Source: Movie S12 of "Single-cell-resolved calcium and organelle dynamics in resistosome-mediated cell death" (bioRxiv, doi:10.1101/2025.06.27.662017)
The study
The authors use a copper-inducible system in Nicotiana benthamiana leaves to switch on a pathogen effector (AVRblb2). The sensor Rpi-blb2 detects it and activates the helper immune receptor NRC4, which triggers hypersensitive cell death. They film what happens inside single living cells.

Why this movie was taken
It is part of the cytoskeleton experiments. Leaves transiently express Rpi-blb2, copper-inducible AVRblb2, CUP2-p65, NRC4-GFP and the microtubule marker mOrange2-MAP4-MBD. Copper was applied two days after infiltration, then confocal time-lapse was taken. Left panel: mOrange2-MAP4 (magenta, microtubules). Middle: NRC4-GFP (yellow) with plastids (cyan). Right: merge. The printed clock (read as h:min:s) runs from -00:15:14 to 00:12:32 over 260 frames, about 6.4 s apart if evenly spaced; zero is a reference point the authors set from the NRC4-GFP signal, not the time of copper treatment. Scale bar 20 µm. Whether the plants were wild type or nrc knockout is not stated for this movie.

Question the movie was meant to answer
Do the microtubules change after NRC4 is activated, and if so how, and when relative to any change in NRC4-GFP?

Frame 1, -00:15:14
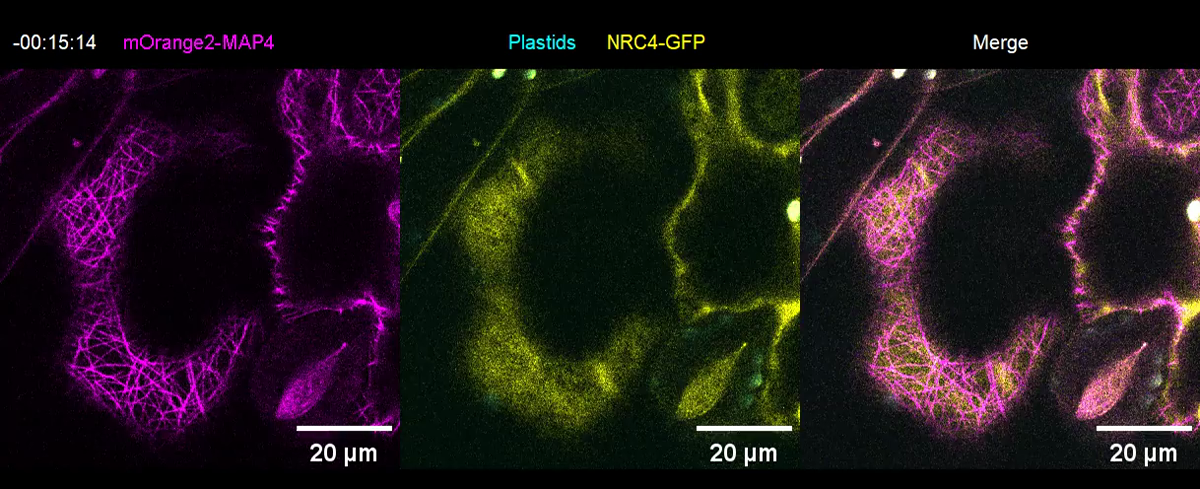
These are living leaf epidermal cells, each with a large vacuole pressing a thin layer of cytoplasm against the wall. Cortical microtubules lie beneath the plasma membrane, where in plant cells they normally guide cellulose synthesis and help organise the cell cortex. MAP4-MBD binds along polymerised tubulin, so filaments report assembled microtubules and a diffuse signal would suggest free reporter.

Copper lets CUP2-p65 switch on AVRblb2, Rpi-blb2 detects it, and NRC4 is activated. From other work, activated NRC4 assembles into a resistosome that gathers at the plasma membrane and promotes calcium entry and death. The movie asks whether microtubules change along this path, and when.

So far the central cell looks intact. Its C-shaped band of cortex, probably a grazing section around the dark vacuole, carries a dense criss-cross of long microtubules, and a neighbour cut edge-on shows short segments along its boundary. NRC4-GFP is mostly diffuse in the same cytoplasm, with a few brighter streaks, probably thicker cytoplasm, and no clear membrane puncta. This fits NRC4 not yet visibly redistributed. Copper was already given, though, so effector production and early signalling may have begun; this is a pre-change baseline, not proof of an uninduced cell.

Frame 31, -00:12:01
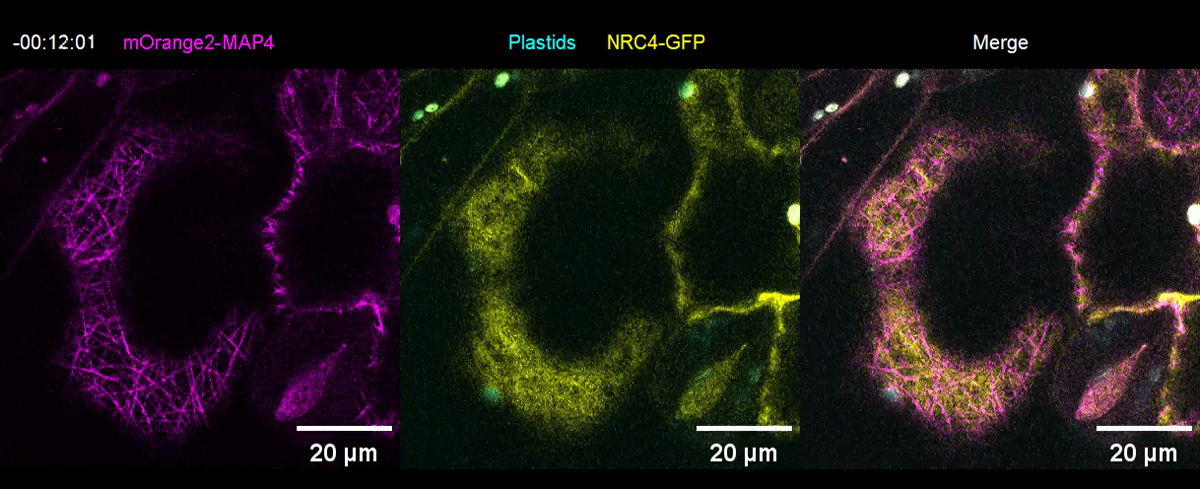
The cell is still moving its cytoplasm, and NRC4 seems to be carried along with it rather than settling at the membrane. In the lower cortex, NRC4-GFP gathered into broad bright patches and a streak at about -14:00 to -13:00, then evened out again by -12:01. Accumulations that form and disperse within a minute or two fit thicker streams of cytoplasm passing beneath the cortex, which supports the earlier reading of the streaks. Stable resistosome clusters would be expected to persist. Small dark gaps in the NRC4-GFP signal are probably organelles that exclude the protein. Plastids also shift position in neighbouring cytoplasm. In plants such transport is mainly driven by myosin on actin, so it suggests these cells still have energy.

The microtubule array remains a criss-cross of long filaments, with individual filaments rearranged. MAP4 has dimmed by about 30%, but a neighbour's cortical array dims by the same amount and the filaments stand out from their background as clearly as before. The loss is therefore bleaching of the reporter, not early loss of filaments.

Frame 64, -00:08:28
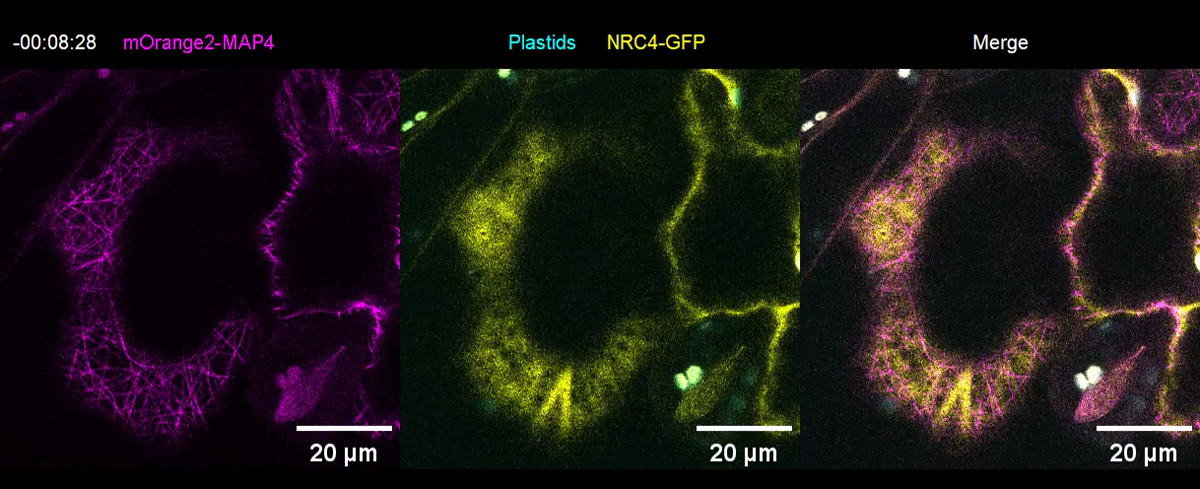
The cells are still streaming and reshaping their cytoplasm, with no lasting move of NRC4 to the membrane. In the lower cortex of the central cell, NRC4-GFP went from a dense patch (-10:50) to a ring (-10:18), evened out by -9:39, then formed oblique streaks that became a V by -08:28. These broad bands do not follow individual microtubules, so they are more likely thick cytoplasmic streams, probably along actin, than resistosome clusters. In the neighbour, cytoplasm looped into the vacuole at -11:22, shrank to a spur and was gone by -09:39. This looks like normal strand remodelling, with the vacuole still intact.

The cortical microtubules remain long and criss-crossed. MAP4 is fainter, but the neighbouring cells dim too, and the central cell's filaments are nearly as distinct from their background as at the start. This is bleaching, and the array itself is essentially unchanged. So far, neither protein shows an activation-linked change.

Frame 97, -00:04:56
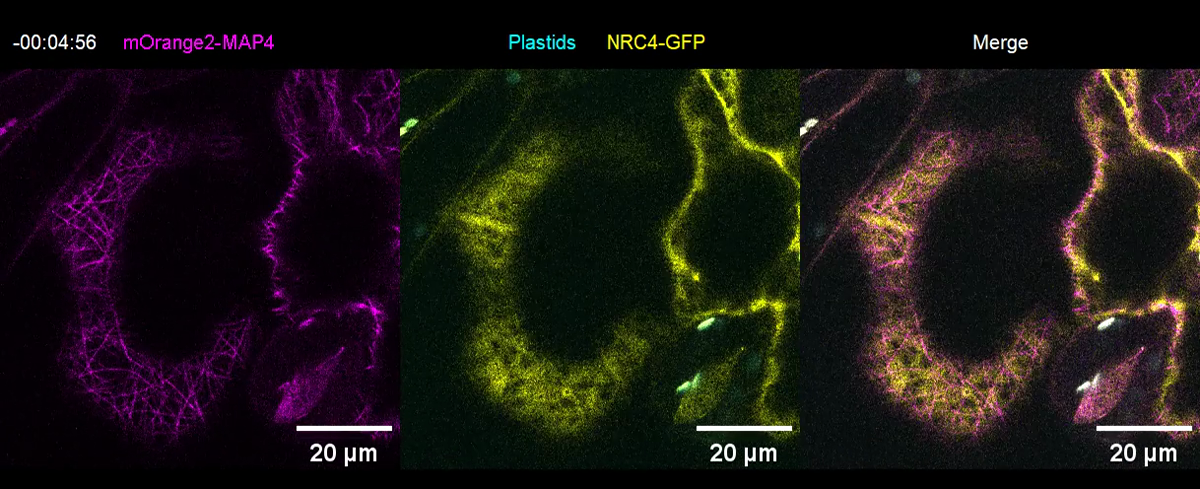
The cells are still streaming, and microtubules are holding while the cytoplasm around them is remodelled. In the central cell, the lower V of NRC4-GFP dispersed by -07:56, and short new bands came and went nearby over the next two minutes. In the upper lobe a patch became paired bands by -07:18 and narrowed to a single streak. That streak almost vanished at about -05:15 and re-formed in much the same place within some fifteen seconds, so it is still present at -04:56. Fading and refilling this quickly fits cytoplasm moving along a recurring route, perhaps one actin bundle, better than a membrane-bound assembly.

The neighbour changes more: from about -06:07 its cytoplasm thickens at the corners, and by -04:56 a spur projects inward and the vacuole looks rounder. This is probably strand remodelling; an early change in vacuole shape or a focus shift is also possible.

The MAP4-labelled filaments remain long and criss-crossed, no less distinct than before, which weakens the case for progressive filament loss. The neighbour's edge also keeps its MAP4 segments, so its cytoplasm is reshaping without obvious microtubule disassembly.

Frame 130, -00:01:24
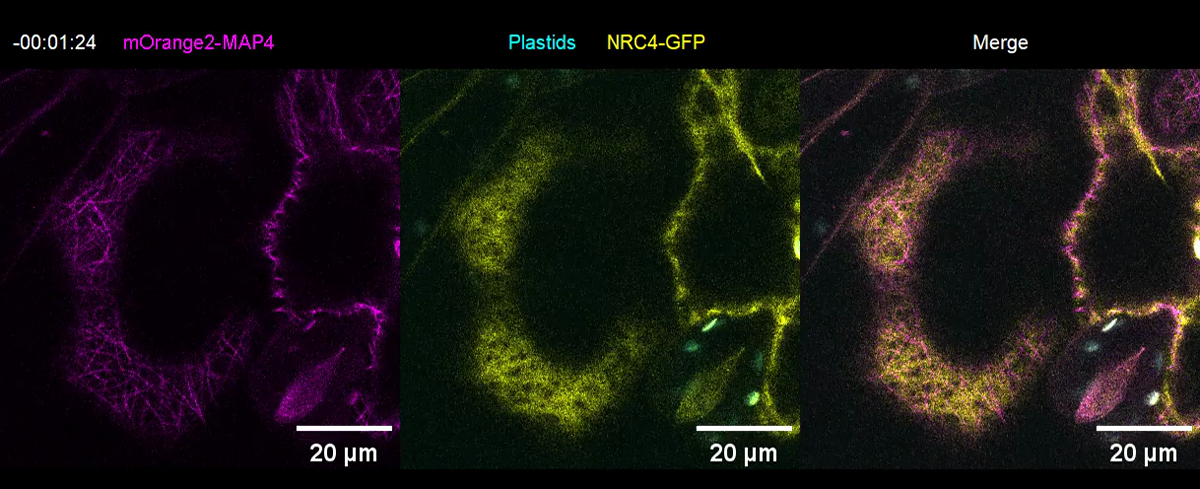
NRC4 is still being carried by moving cytoplasm, and just before time zero it is more evenly spread rather than more clustered. The streak in the central cell's upper lobe shifted and tilted by -03:13 and was gone by -02:35, when a broad patch briefly filled the lower cortex. By -01:24 both lobes show diffuse NRC4-GFP with small dark gaps, probably organelles. This supports the streak having been a cytoplasmic stream, since a stable membrane assembly should not disperse so readily.

The neighbour lost its inward spur by -04:18 and its vacuole became angular again, so the earlier rounding was transient. New strands then formed, including a thick one from its upper corner, and plastids kept moving nearby, all suggesting active transport.

Microtubules remain assembled. Those in the upper lobe now include curved filaments around its rim, probably local rearrangement, while long crossing filaments persist below. Slight loss of contrast there could be focus or bleaching, so there is still no clear depolymerisation.

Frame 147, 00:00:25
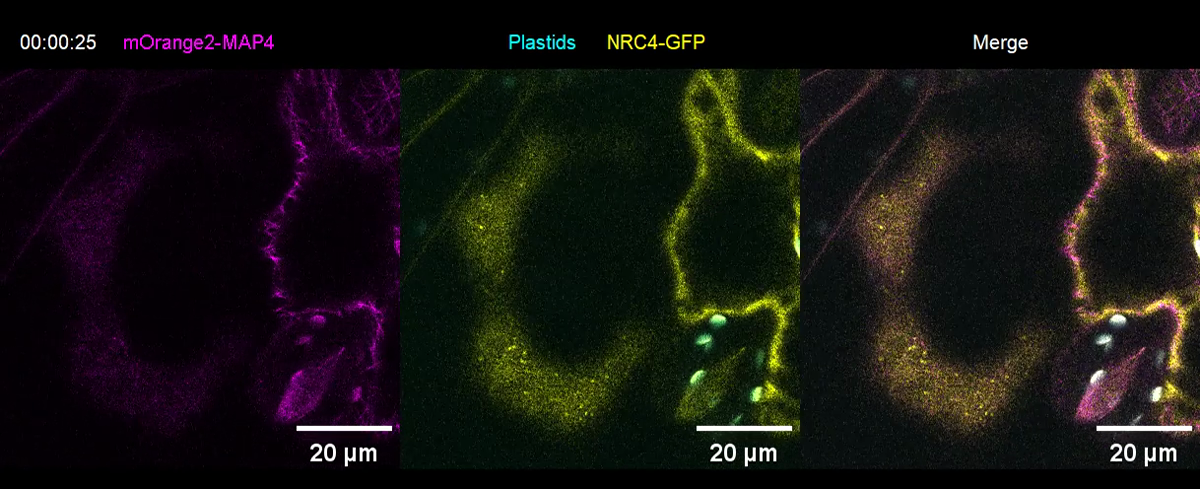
The central cell's cortical microtubule array collapses over about a minute, just before NRC4 visibly clusters. MAP4-labelled filaments begin to thin at about -01:10, still form a recognisable array at -00:46, are half lost by about -00:35, and survive only as short traces in the upper lobe until about -00:07. Depolymerisation is likely, though MAP4 detachment is possible. Bleaching or a general focus shift is unlikely, because neighbouring cells keep sharp filaments and edge segments. A local shift of this cell's cortex is harder to exclude: the remaining diffuse MAP4 does not brighten as freed reporter might, and NRC4-GFP in the same cortex also dims by about 30% from -00:39.

Over the same minute the small dark gaps in NRC4-GFP fade, perhaps because organelles or cytoplasm have been displaced. Distinct puncta emerge between 00:00 and +00:06 and are brighter and more numerous by +00:25. Unlike the earlier streams, these suggest NRC4 assemblies, probably at the membrane.

Microtubule loss therefore starts about 70 seconds before visible clustering and is nearly complete when the first puncta appear. Calcium entry through resistosomes too few to resolve could drive it, since raised calcium locally depolymerises cortical microtubules in other plant cells [PMC4566988]. Calcium is not measured here, however, and the order alone does not establish cause.

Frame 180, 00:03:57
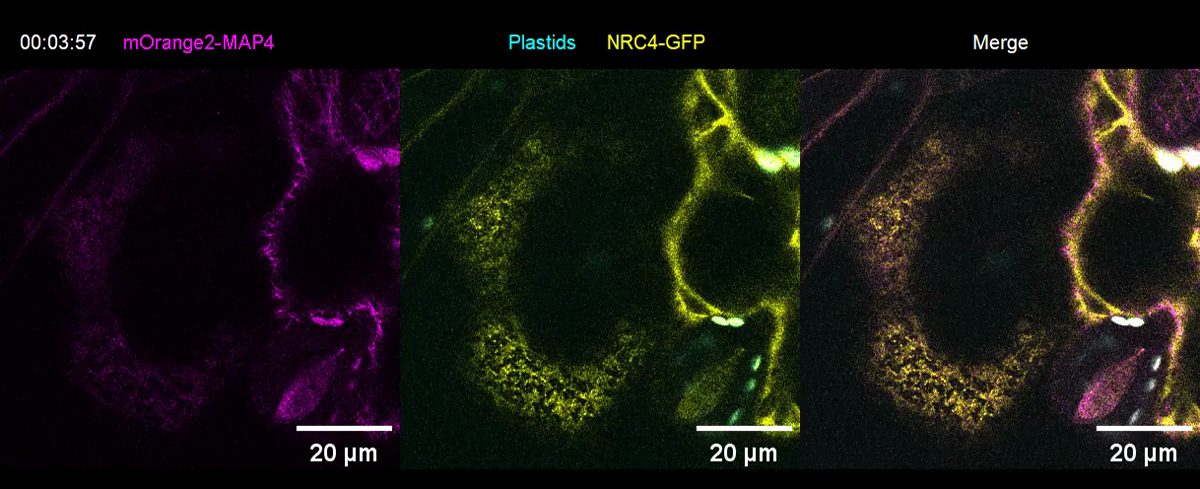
The central cell turns scattered NRC4 puncta into lines and then a dense mesh across its remaining cortex, and its microtubules do not recover. The first puncta stay in place and multiply by +01:04. From about +00:45, thin NRC4 lines emerge along the courses microtubules held just before their collapse; they are clear by +01:30 and match that last array better than earlier ones. NRC4 may be assembling at membrane sites the microtubules had marked, or coating microtubules that have shed MAP4, which would weaken depolymerisation as the explanation.

Between about +01:36 and +02:47 dark gaps open and the pattern becomes a coarse network that persists to +03:57. Cytoplasm condensing around swollen organelles or small vacuoles could shape these gaps, and the faint MAP4 mottling that follows them makes this plausible. The broad streams no longer appear and the NRC4 pattern stays fixed over minutes, so transport in this cortex has largely stopped.

MAP4 remains mostly a haze without long filaments, while NRC4 is finely resolved in the same cortex. This weakens the local focus-shift explanation and favours lasting loss of MAP4-labelled filaments.

The neighbour keeps its MAP4 segments, remodels strands and moves plastids to its upper corner, so it is not responding in step.

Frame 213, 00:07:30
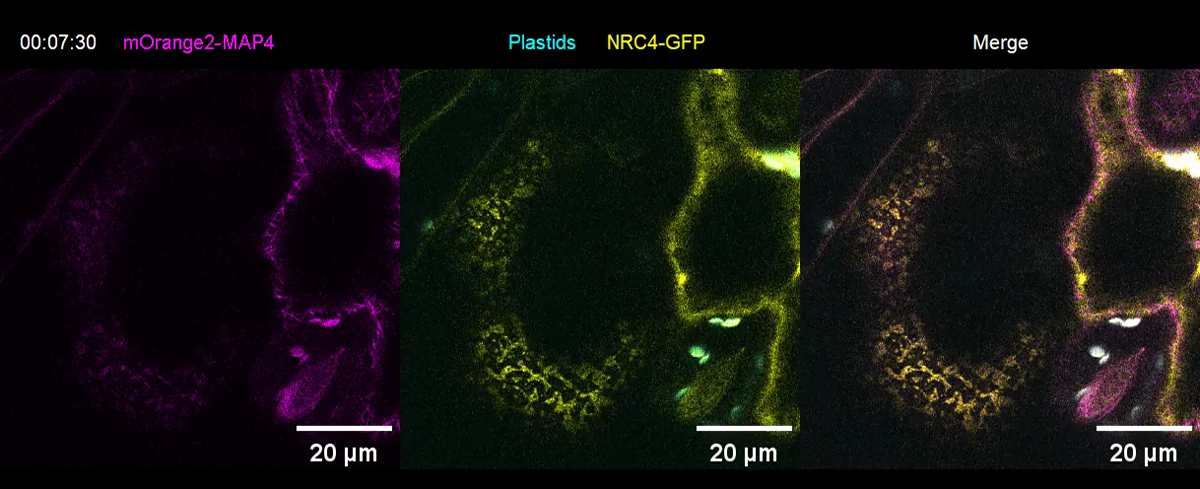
The central cell is now changing slowly: its NRC4 mesh coarsens without dispersing, and no microtubule array returns. Between +03:57 and +07:30 the fine network becomes thicker, worm-like segments separated by wider dark gaps, but its overall layout persists. Nothing streams through it, which further suggests that transport in this cortex has stopped. MAP4 remains a dim, mottled haze that increasingly follows the NRC4 mesh. Released reporter in cytoplasm squeezed between swollen organelles or vesicles would look like this, so at least part of the mesh may be condensed cytoplasm rather than resistosomes alone. Signal bleed-through can explain only part of the overlap, because NRC4-bright strands in the neighbour carry about half as much accompanying MAP4 signal.

The neighbour still moves its cytoplasm. A thick mass fills its upper corner at +04:30 and drains by +05:08, and its strands then shorten and mostly disappear by +07:30, leaving one bright NRC4 spot near the lower corner, probably a strand remnant. Its MAP4 segments and filaments persist, so strand loss here is not accompanied by microtubule collapse. It could be ordinary remodelling or slowing transport.

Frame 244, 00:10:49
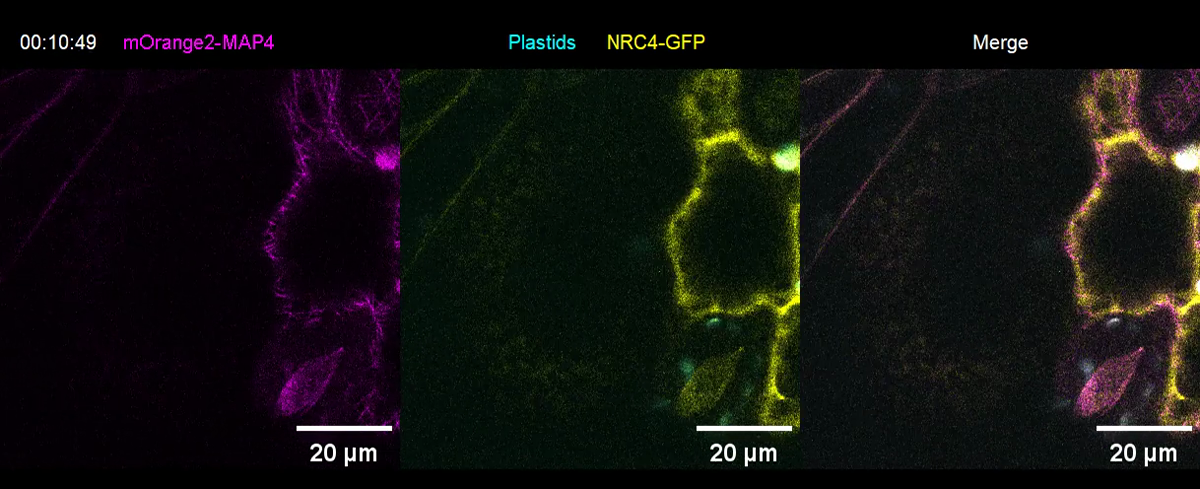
The central cell holds its NRC4 mesh nearly fixed for almost three minutes, then both NRC4-GFP and the MAP4 haze fall to about a tenth of their strength between +10:17 and +10:49. The static layout up to +10:17 reinforces the view that transport in this cortex has stopped. The mesh then blurs in place as it dims. That fits the cortex sinking out of the imaged plane as the cell loses turgor, or proteins leaking out after the plasma membrane ruptures. A focus change of the whole field is unlikely, because the wall alongside and the neighbour's edge stay equally sharp. A local shift of tissue remains possible: plastids beside and below the cell fade at the same moment, though collapse of this cell could itself move them. Death therefore cannot be dated from this loss alone, and no microtubules return before it.

The neighbour keeps sharp MAP4 segments and redistributes its cytoplasm. Its bright NRC4 spot is gone by +08:02, thick cytoplasm shifts along its lower edge, and nearby plastids move and separate. This weakens the earlier suggestion of slowing transport and again shows that microtubule collapse is confined to the central cell.

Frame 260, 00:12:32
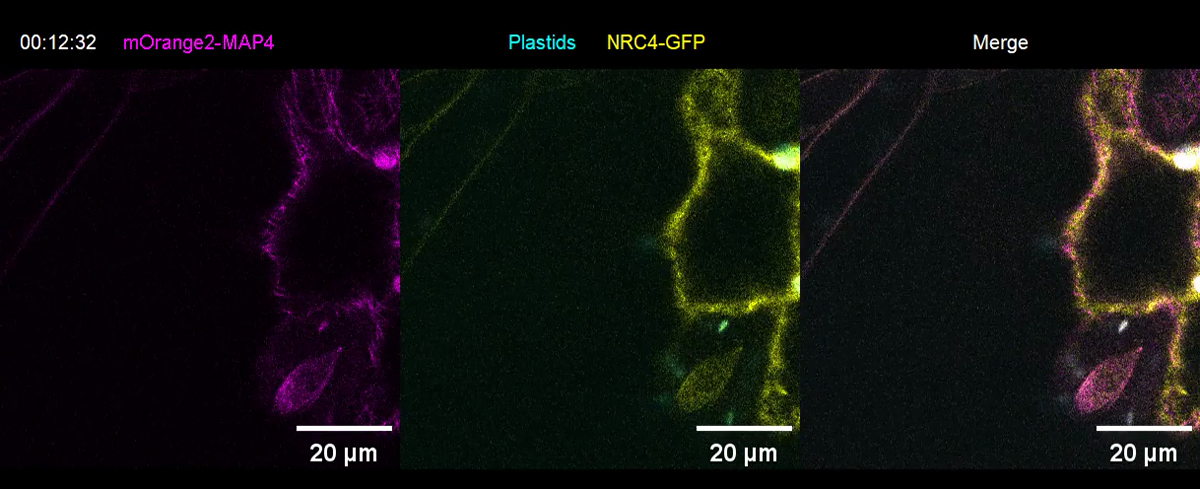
The central cell loses its last visible NRC4-GFP and MAP4: the faint crescent of cortex is gone by +11:08 and nothing returns by +12:32. This completes the fade rather than marking a new step. Leakage through a ruptured plasma membrane or collapse of the cortex out of the imaged plane would both explain it. The neighbour's edge stays sharp and a plastid below is bright again at +12:32 without the central cell reappearing, which argues against a brief focus shift but not a lasting local one. Without a viability marker, death remains probable rather than shown.

The neighbour is still moving cytoplasm: the thick NRC4-GFP bridge at its upper corner disperses by +11:21 and its rim evens out, while its MAP4 segments persist.

Overall, the central cell's MAP4-labelled microtubules begin to disappear about 70 seconds before NRC4 visibly clusters, are nearly all gone when the first puncta appear, and do not recover while its cortex can be seen. NRC4 then partly retraces their former courses. That order, in one cell, makes microtubule loss an early correlate of NRC4 clustering but does not show which process drives the other.

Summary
Copper induces AVRblb2, Rpi-blb2 detects it, and NRC4 is activated. In other work, activated NRC helpers move to membrane puncta as resistosomes [PMC9975940], and related resistosomes promote calcium entry and death. From -15:14 to about -01:15, the central cell kept a criss-cross of assembled cortical microtubules, which dimmed only as the reporter bleached, while NRC4-GFP stayed mostly diffuse in moving cytoplasm. Its patches and streaks formed and dispersed, as streams would. Between about -01:10 and 00:00 the microtubule array gave way to a MAP4 haze. NRC4 puncta were clear by +00:06 and multiplied by +01:04. From about +00:45, NRC4 lines appeared along the former microtubule courses, and by about +02:47 the pattern had become a mesh that coarsened until +07:30 and then held almost still. The earlier streams never returned, so cytoplasmic transport had largely stopped. Both proteins nearly vanished between +10:17 and +10:49, and the remainder was gone by +11:08. Membrane rupture or cortical collapse could explain that loss, and a lasting local shift is not excluded. A second cell in a companion movie (S13) lost its cortex in the same way about eight minutes after clustering, so a chance focus shift is less likely. Death is probable but not shown. The neighbouring cell kept its MAP4 segments and remodelled its cytoplasm throughout.

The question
The movie largely answers it. Microtubules do change: the central cell's filaments begin to thin about 70 seconds before NRC4 puncta are visible, are half lost about 35 seconds before, and are nearly gone when puncta appear at 00:00 to +00:06. They do not return while the cortex is visible. Sharp filaments in the neighbour argue against bleaching, and finely resolved NRC4 in the same cortex weakens the focus explanation. The cell in Movie S13 repeats the order, losing its filaments between about -00:50 and 00:00. Depolymerisation is likely, although MAP4 detachment is possible. The order concerns visible clustering only, because NRC4 may be activated before puncta can be resolved. Two cells, with no calcium readout or matched control here, cannot show that NRC4 causes the loss.

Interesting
First, NRC4 lines retrace the microtubules that have just disappeared, in this cell and in Movie S13. The match is well above chance and best for the last array before collapse. NRC4 may assemble at membrane sites that microtubules had marked, or coat microtubules that have lost MAP4. I am confident of the match, not of its cause. A tubulin label instead of MAP4, with oryzalin or taxol given before copper, would separate these.

Second, the dark gaps in NRC4-GFP fade as the microtubules collapse, and streams are absent afterwards; in a companion actin movie (S11), cables break up around the time NRC4 clusters. One upstream signal, perhaps calcium, may disrupt microtubules, actin and organelle position together. Confidence is low to moderate. Imaging a calcium sensor with both cytoskeletal markers, with and without a calcium channel blocker, would test it. In tobacco cells treated with a death-inducing elicitor, taxol reduced both microtubule loss and mortality [PMC12310787], so taxol could also test whether microtubule loss contributes to death here.

Third, the mesh coarsens and the MAP4 haze increasingly follows it, more than bleed-through explains. Some of the mesh may be cytoplasm squeezed between swollen organelles or vesicles. Confidence is moderate. Free cytosolic fluorescent protein with membrane and ER markers would test this.

Fourth, the central cell collapses within about a minute while its neighbour does not respond. Switching may be cell-autonomous and threshold-like, or the neighbour may simply express less of a component. I am confident of the asynchrony but not its cause. Measuring effector, Rpi-blb2 and NRC4 levels per cell against collapse time would test this.

